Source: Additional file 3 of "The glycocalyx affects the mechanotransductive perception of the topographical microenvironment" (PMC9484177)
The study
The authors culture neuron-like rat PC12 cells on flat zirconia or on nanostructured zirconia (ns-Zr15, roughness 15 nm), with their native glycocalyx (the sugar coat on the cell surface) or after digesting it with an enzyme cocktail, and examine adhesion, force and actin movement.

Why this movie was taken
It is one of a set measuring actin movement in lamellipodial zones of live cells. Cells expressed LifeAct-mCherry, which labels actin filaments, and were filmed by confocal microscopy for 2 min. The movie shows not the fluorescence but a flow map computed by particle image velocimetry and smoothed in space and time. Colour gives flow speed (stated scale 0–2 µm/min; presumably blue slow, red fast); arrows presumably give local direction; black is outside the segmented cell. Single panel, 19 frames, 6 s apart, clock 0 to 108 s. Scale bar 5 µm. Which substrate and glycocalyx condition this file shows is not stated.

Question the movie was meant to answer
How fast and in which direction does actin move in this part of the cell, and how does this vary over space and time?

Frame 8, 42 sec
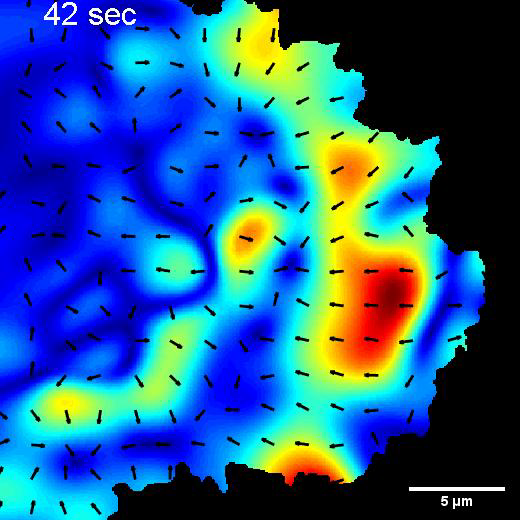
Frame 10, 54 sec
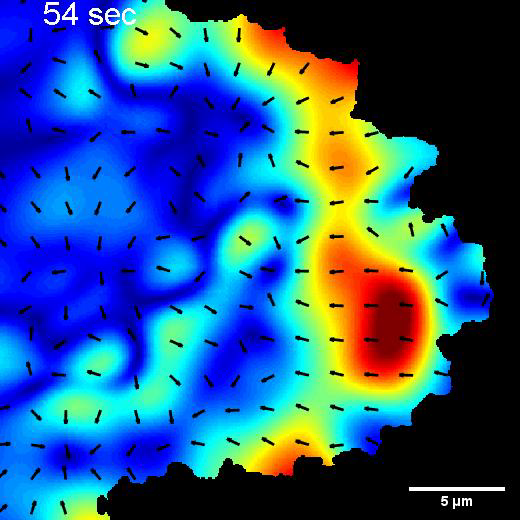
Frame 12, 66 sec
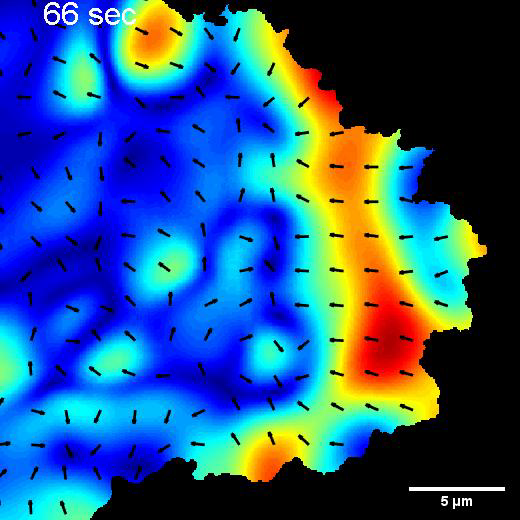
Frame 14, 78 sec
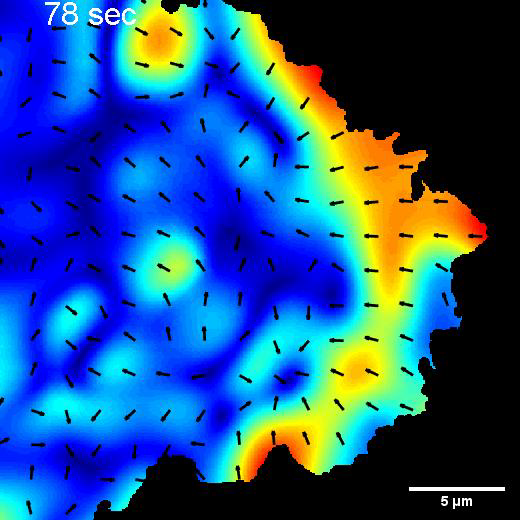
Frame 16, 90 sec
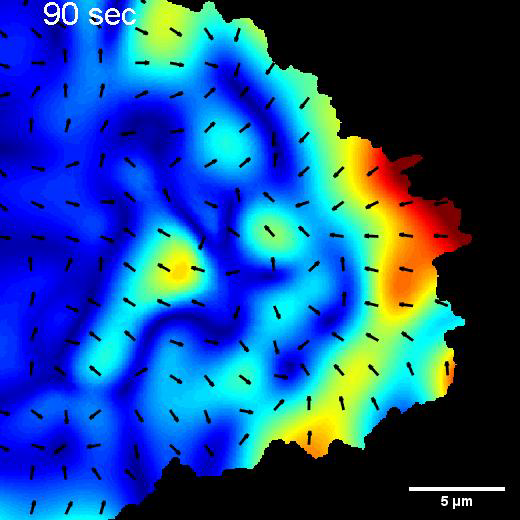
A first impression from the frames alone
One deep actin site reverses from fast outward to faster inward motion in about a minute. Seen: actin at this site runs outward near 1.5 µm/min at 42 s, nearly stops around 78 s, and runs inward at or above the 2 µm/min scale limit by 102-108 s. It becomes the fastest place in the cell although it lies far from the edge. Established: contractile pulses and actin waves occur in other adherent cells. Inference: a contractile focus may have formed on the inner side of this site, or the balance between two opposing centres may have switched. A dorsal ruffle, a moving actin-rich spot or an organelle pushing the network could give the same vectors. The peak falls in the last frames, where temporal smoothing is least constrained.

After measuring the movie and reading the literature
Deep actin flow turns around within a minute
In one cell's computed actin-flow map, a patch about 10 µm behind the front moves outward at about 1.5 µm/min, stalls, then moves inward and sideways at or above the 2 µm/min display limit, while a spot beside it changes from a place where flow converges to one where it spreads apart; this was seen once, and without the raw images the cause cannot be named.

First the limits. This is one event in one cell, in 1 of 4 movies, and only the computed flow map can be seen. What moved, and why, is untested.

Actin in a lamellipodium normally flows inward from the edge. In this cell, which Fig. 5B identifies as flat zirconia with digested glycocalyx, a deep patch first flows the other way. The first reader's account holds: outward at 1.4-1.5 µm/min at 36-42 s, still at 78 s, and at or beyond the 2 µm/min colour limit by 102-108 s. Two corrections matter. The turn is 141°, so the late motion is more sideways than inward. The patch is 10 µm behind the front but 6.6 µm from the nearest edge.

Noise is an unlikely but not excluded source. Narrowly correlated noise never gave such a reversal; noise correlated over more than a micrometre did in 9 of 40 runs. One bad last field is not enough. The final speed is insecure: the stated boxes suggest a search limit of 2 µm/min per axis (inference), and the last frames have one-sided smoothing.

The surroundings add a clue. Beside the patch, flow converged from the first frame (-0.77/min at 0 s, -0.78 at 48 s), passed zero near 78 s and diverged at +0.73/min by 108 s. This is the only such switch among 129 testable points here and 171 in the other three movies. It survives leaving out any grid point, and noise never made it in 160 runs. I read this as a convergence zone that dissolved and gave way to spreading (40%). Against it, a source already lay inward of the patch at 42 s, and the sink was as strong at 0 s while the patch was slow. The proposed inner contractile focus is not favoured, because late convergence there is weaker than the outer source.

A moving ruffle or wave about 3 µm wide is nearly as likely (33%): it would also leave a source behind and a weak sink ahead. Small spots would be diluted by smoothing unless their surroundings were untracked.

No deep reversal occurs in the other three movies, but two show narrow processes and the third is slower. No link to glycocalyx digestion can be drawn.

The paper plots speeds and shows the outward phase as an unremarked still; Figs. 1 and 6 and the supplement add no flow data. Outward actin waves beside retrograde flow (PMC12936205), local contraction pulses (PMC7710677) and pulses with 50-100 s periods (PMC5783953) are known. What is left is one sink-to-source switch. Raw LifeAct frames would settle it.

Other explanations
1. Broad moving ruffle, actin wave, vesicle or bundle tracked as flow, 33%. For: oblique path, source behind, weak convergence ahead, as for any travelling object. PIV of LifeAct cannot tell object from network motion. Against: a spot ≤1.5 µm in tracked static actin keeps only ~20% of its speed after smoothing, needing ~10 µm/min; a ruffle ≥3 µm, or a spot among rejected vectors, remains possible.
2. PIV search limit or correlated mismatch inflating the surge, 17%. For: boxes of 0.6 and 1 µm, if full widths, allow only 0.2 µm per 6 s, 2 µm/min per axis (inference); the 108 s vector has ~1.6 on one axis after averaging. The kernel is one-sided in the last two frames. Widely correlated noise gave reversals in 9 of 40 runs. Against: a single last field carries 40% of the weight at 108 s and deconvolution starts inward motion at 84-90 s; noise never gave the divergence switch (0 of 160).
3. New contractile focus on the inner side, 10%. For: weak late inward sink. Against: the strongest change is the outer source. No myosin or Rho data.

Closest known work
Nearest opened: PMC12936205 (passages): outward actin movement by waves alongside retrograde flow in primary T cells, ~41 nm/s (~2.5 µm/min). Same: outward actin motion at similar speed within inward flow. Differs: T-cell synapse; no one-site reversal in the passages read.
PMC7710677 (opened, passages): local Rho/myosin contraction pulses in adherent U2OS cells. Same: local transient contraction sites. Differs: reporters rather than flow; no reversal in the passages read.
PMC5783953 (opened, passages): actomyosin pulses (period 50-100 s), travelling dense regions in fly epithelium. Same time scale; different tissue.
PMC11802916 (opened, passages): same PIV family and kernels; averages over whole movies.
PMC9484177 (source, opened): same movie, speed only.
PMC13646499, PMC5481797, PMC4289068: abstracts only (contraction pulses, dorsal ruffles).
Left as new: only the sink-to-source switch at one place with reversal beside it, n = 1.

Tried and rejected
Repeated frames: none. End-of-record speed inflation: none. Narrowly correlated PIV noise and a single bad last field: cannot make it; broadly correlated noise makes the reversal in 9 of 40 runs, so it is not fully excluded, though it never made the divergence switch. Small punctum in tracked static actin: rejected; in untracked actin: open. Pure 180° turn: rejected (141°). 'Sink deepest at 48 s': withdrawn, it was equal at 0 s. Inner contractile focus: not favoured. Uninformative: share of pixels peaking in first or last frame; half-maximum width at 90 s merged with the edge band.

